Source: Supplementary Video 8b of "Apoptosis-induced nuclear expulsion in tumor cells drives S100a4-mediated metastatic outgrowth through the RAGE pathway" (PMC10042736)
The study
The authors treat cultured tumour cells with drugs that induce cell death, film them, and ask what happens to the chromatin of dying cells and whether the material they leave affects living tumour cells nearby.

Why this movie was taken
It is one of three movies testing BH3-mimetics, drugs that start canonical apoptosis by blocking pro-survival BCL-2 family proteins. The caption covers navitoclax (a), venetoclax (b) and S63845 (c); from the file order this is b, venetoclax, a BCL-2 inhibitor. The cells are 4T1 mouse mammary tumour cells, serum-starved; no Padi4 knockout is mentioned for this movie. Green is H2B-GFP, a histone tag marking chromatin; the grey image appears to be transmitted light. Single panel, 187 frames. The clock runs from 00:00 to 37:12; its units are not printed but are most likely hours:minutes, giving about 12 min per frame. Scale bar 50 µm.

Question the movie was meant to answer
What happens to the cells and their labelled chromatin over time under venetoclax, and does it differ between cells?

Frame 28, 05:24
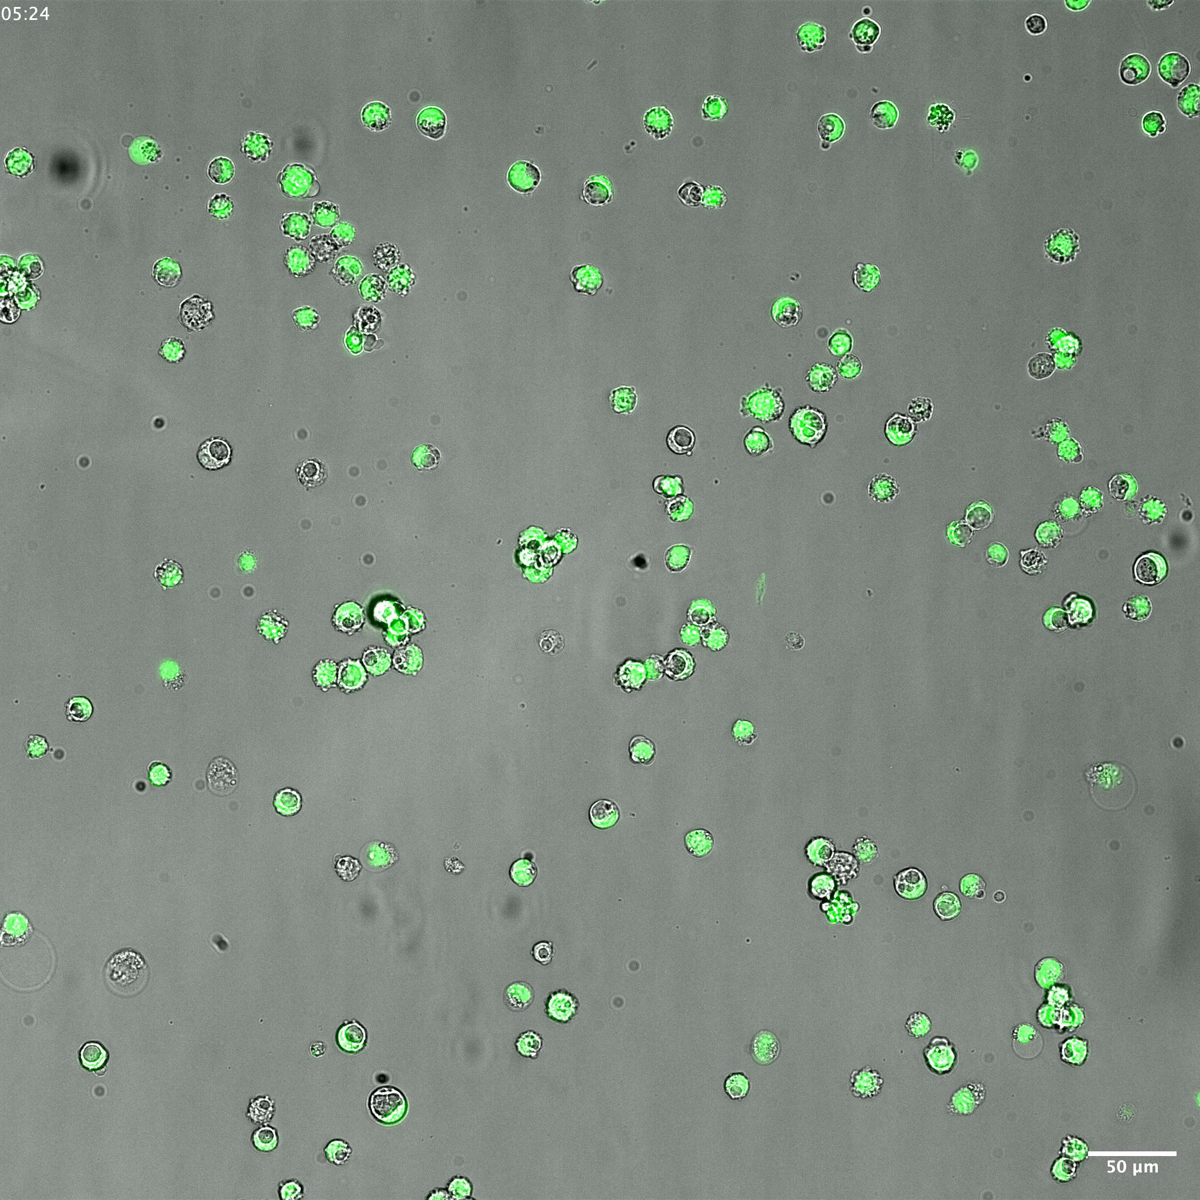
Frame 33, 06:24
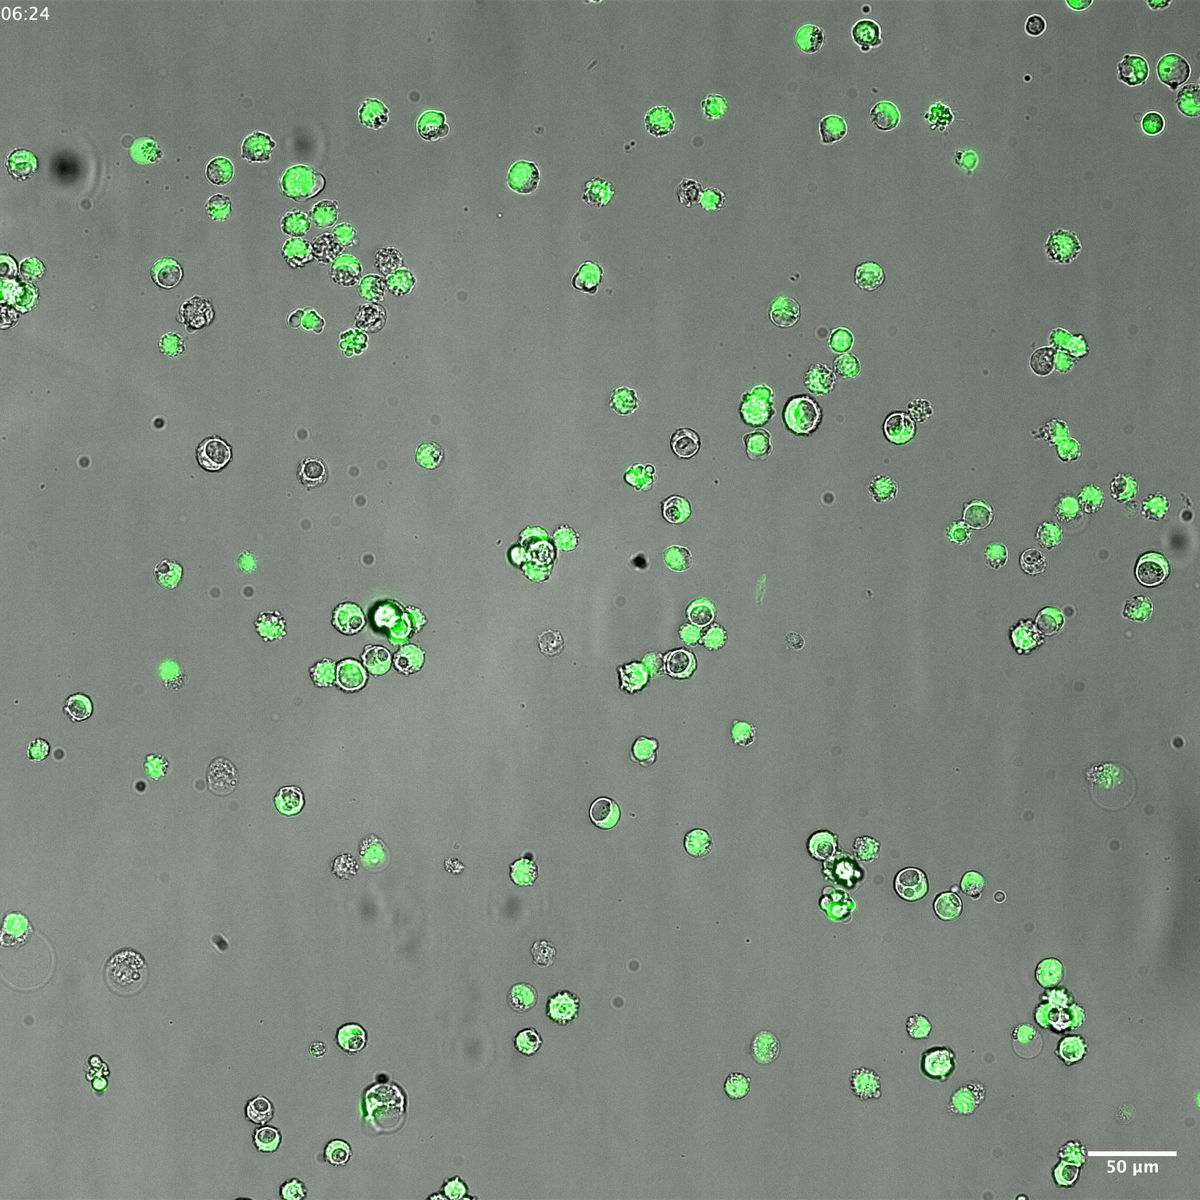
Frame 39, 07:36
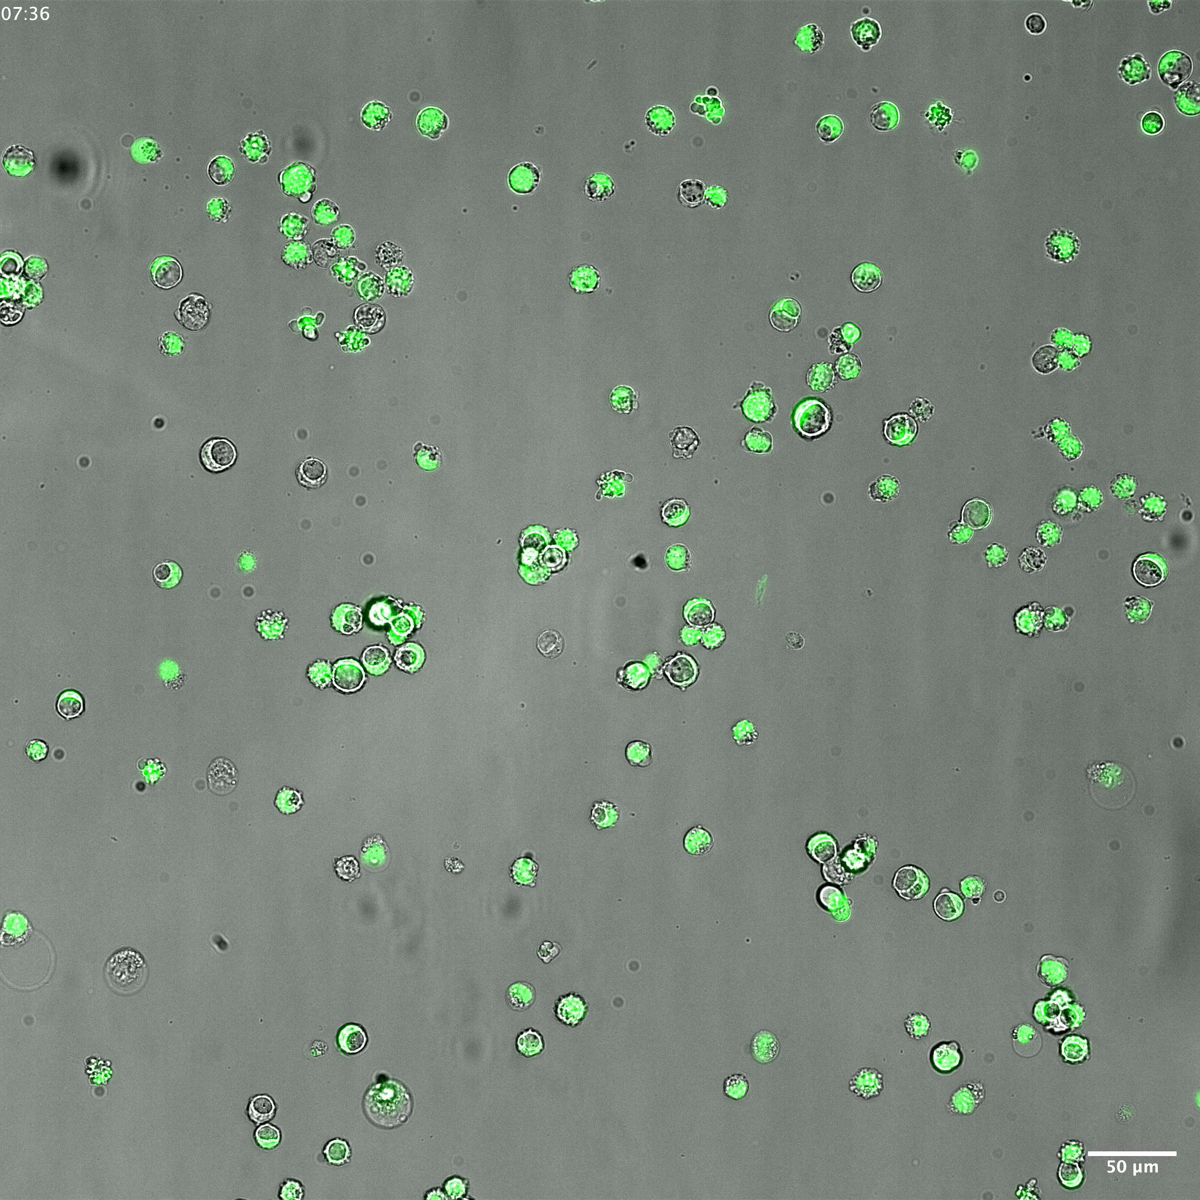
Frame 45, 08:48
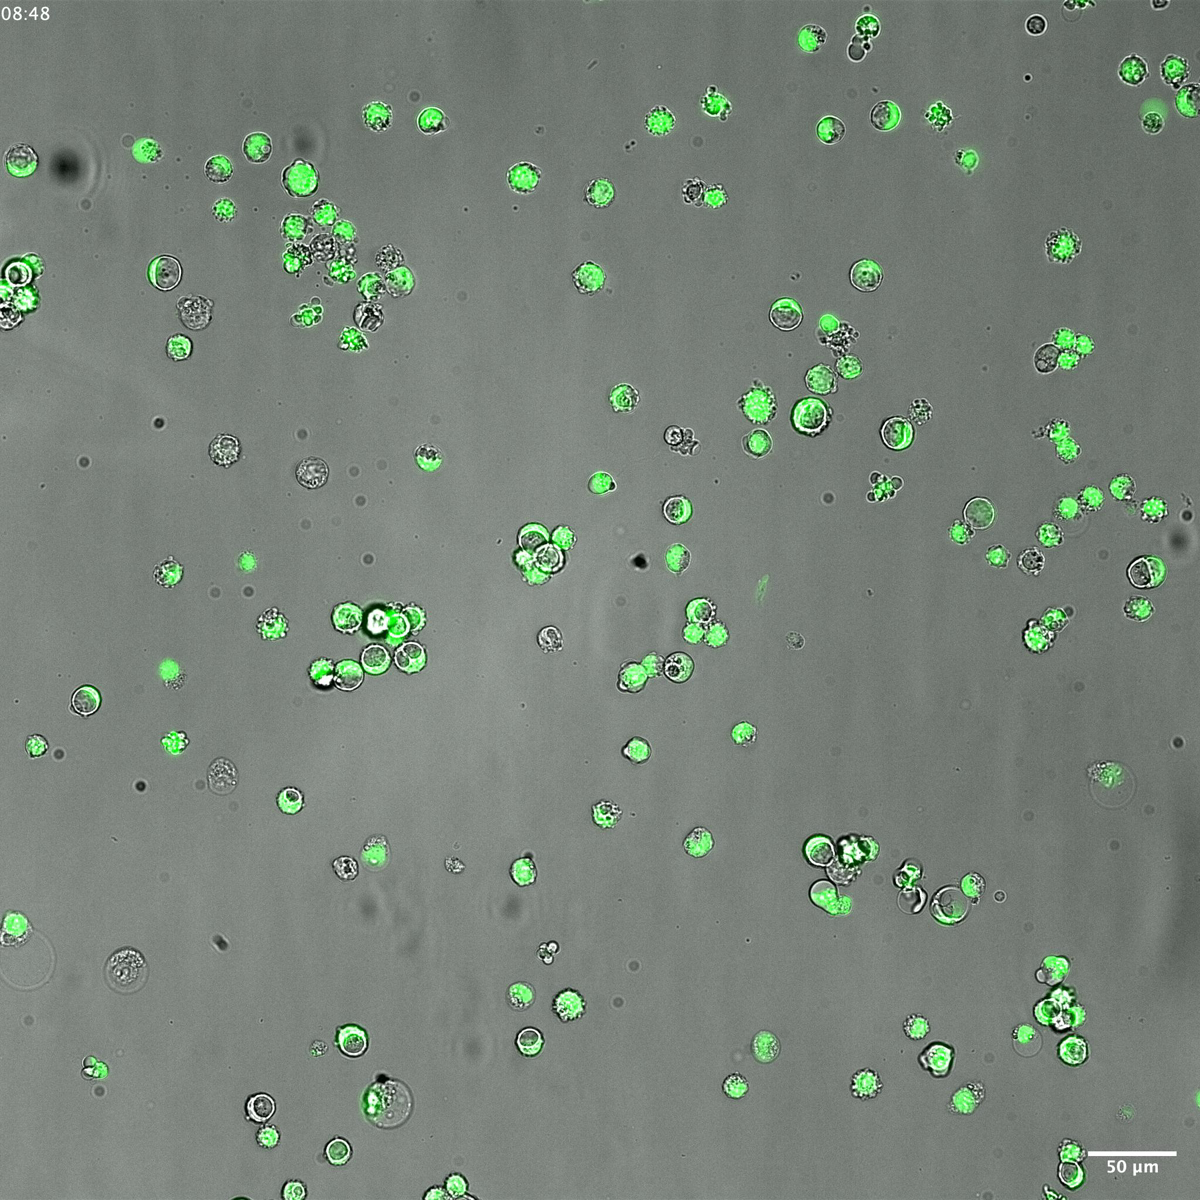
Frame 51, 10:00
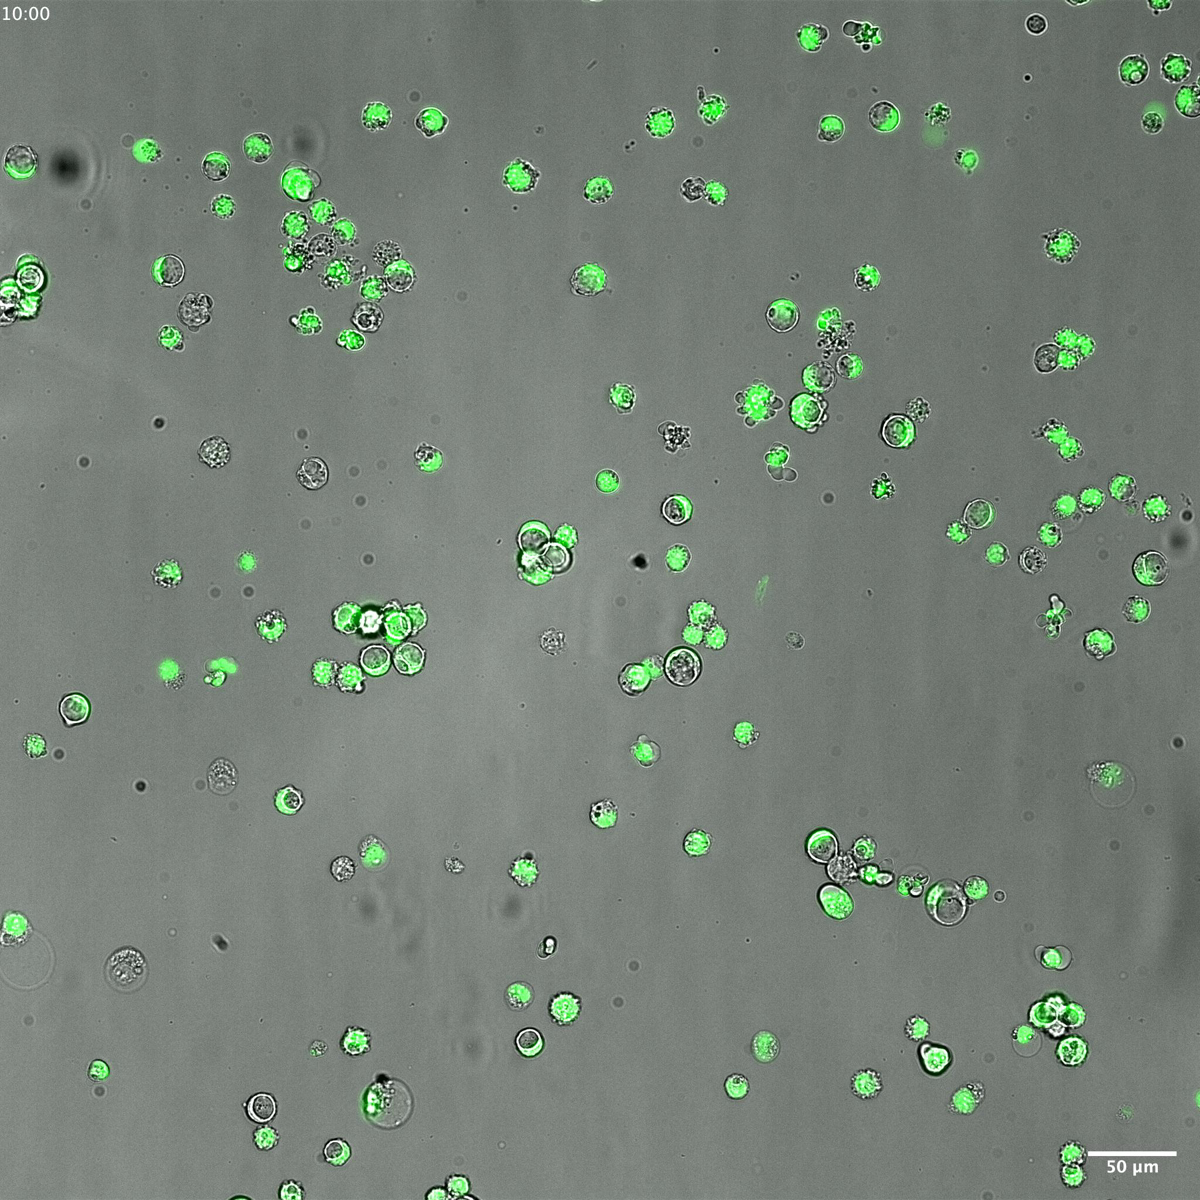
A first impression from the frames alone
One stationary cell passes through vacuolation twice, recovers its knobs between, then dies with chromatin spread. Seen in the sampled frames: the cell holds a large vacuole with H2B-GFP in a crescent from about 04:12 to 15:48, is compact and knobbly from about 16:36 to 24:36, vacuolates again at about 25:24 to 29:24, carries clear lobes beside bright compact chromatin at 31:48 to 32:48, is compact at 34:00 to 35:00, and has a diffuse H2B-GFP cloud by 36:00. The notes describe these states in different cells; here they occur in one. It shows that vacuolation is neither a separate fate nor proof of rescue, and that a nucleus can be squeezed into a crescent for many hours, regain its form and still end in release. Inference: vacuolation may be a stress state cells enter repeatedly until a separate death decision is taken.

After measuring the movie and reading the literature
Tumour cells swell with vacuoles, recover, swell again
In a film of tumour cells under venetoclax, one cell swelled with vacuoles that flattened its nucleus, shrank back within about an hour, swelled again hours later, then blebbed and spilled its chromatin; four more cells in two sister films also swelled twice.

Did one 4T1 cell under venetoclax swell with vacuoles, recover, swell again and only then die? Yes, with one caution: its second swollen state is foamy, so a single second vacuole is not resolved.

What is missing comes first. There is no untreated movie, fluid tracer or death marker, and I did not test whether vacuole history changes the risk of death. My detector found almost none of the second cycles: two tracks, one of them false. The repeats below were read by eye, unblinded, and are minimum counts.

The cell at about (785,312) can be followed from frame 6 to 187. Small vacuoles merge into one that presses the nucleus to the rim as the cell widens from 17.3 to 23.8 um. Over about an hour it shrinks to 15.9 um, roughly a 3.4-fold volume loss; the nucleus rounds up without lasting loss of H2B-GFP, and the surface is knobbly again. It stays compact for over eight hours. From about frame 130 it swells to 21-22 um, the nucleus again pushed aside. Blebbing starts at frame 158, the nucleus shrinks and brightens, and at 179-180 green fills the surrounding balloons.

Two clear cycles occur in five of 178 isolated tracks, in all three BH3-mimetic movies: this cell; (1072,954) and (650,866) under navitoclax; (1066,19) and (414,81) under S63845. Four of the five then bleb and release chromatin; (650,866), whose second vacuole is single and smooth, is intact at the end. Six more cells deflate and stay compact to the end. In these cells, then, vacuolation was reversible and did not by itself decide survival or death.

Other cells speak against a full separation from death. The tracked cell and (1072,954) bleb straight from the swollen state, and some vacuolated cells die with no clear recovery. The 'repeated stress state before a separate decision' remains inference. The caspase-3 set is GFP only, and four Raptinal stills showed no giant vacuole, which is weak.

The source paper reports nuclear bursting and averaged chromatin and calcium curves; I found no vacuoles in the passages searched or in Figs 1 and 2 and Extended Data Figs 2 and 3. The nearest known result is the giant vacuole of detached cells, which protects from anoikis and disappears on re-attachment (PMC11542918). What is left as new is collapse without visible re-attachment, a second swelling in the same cell, and later chromatin release. It is a new case of a known kind, cause unknown.

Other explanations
1. Different cells in one place: continuous track over frames 6-187; 0.01.
2. The second state is a surface balloon: outline stays round, diameter rises smoothly 17 to 22 um and the nucleus is dented; thin-walled lobes start only at 159; 0.05. For the tracked cell, general cytoplasmic swelling with foam, not a true vacuole, remains possible; 0.2. In 8a (650,866) the second vacuole is single and smooth.
3. Rotation or focus: explains face-on views such as 73-80, not the fall from 24 to 16 um; 0.03.
4. Fluid lost across the plasma membrane by volume regulation rather than by vacuole fusion: not separable; 0.3.
5. Dilated ER (paraptosis-like) rather than macropinosomes: no marker; 0.25.
6. Methuosis as a one-way vacuolar death: against it, vacuoles regress and death shows blebbing and chromatin condensation; 0.05.
7. Starvation or detachment alone, no drug effect: not testable without a vehicle movie; 0.4.

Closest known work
Nearest, opened in passages: PMC11542918 (eLife 2024). Detached MCF-10A and other cells with disrupted actin form macropinocytic vacuoles that coalesce into one giant vacuole (GUVac) and resist anoikis; it breaks up and is eliminated when cells re-attach without latrunculin. Same: coalescence, giant vacuole, rounded cells, reversibility. What is left as new: collapse with no re-attachment seen, a second swelling in the same cell (5 cells), and later chromatin release in 4 of them, under BH3-mimetics.
Not opened, abstract openings only: PMC11649232 (commentary on GUVac); PMC3118192 and PMC4329815 (methuosis: vacuoles leading to rupture); PMC6169148 (drug-induced macropinosomal vacuoles); PMC3868604 (obatoclax/ABT-737 ER stress).

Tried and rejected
Two wrong cells were inspected first: (627,396), which never forms a large vacuole, and (585,277), which forms one, loses it and keeps lobes without release. Segmentations that jumped to dust or neighbours were discarded for a check. The first population script gave no output and was redone.
The detector (peak at least 17% prominent) flagged 12 of 69 (8b), 9 of 52 (8a) and 12 of 57 (8c) tracks; several are blebbing or bursting cells, not vacuoles. Its two-cycle count was 1, 0 and 1, one of the two false. It missed 4 of the 5 two-cycle cells, so no frequency is given. Clustered, drifting and short-tracked cells were excluded. Strips were read by one unblinded reader; the second cycles were not measured in the four other cells.
On 7a/7b the detector follows nuclei only and is uninformative; nuclei are already crescent-shaped at frame 2 in 7b, so a crescent alone is not evidence of a vacuole. 8a (377,1150) has one large vacuole and a weaker later swelling and was not counted.

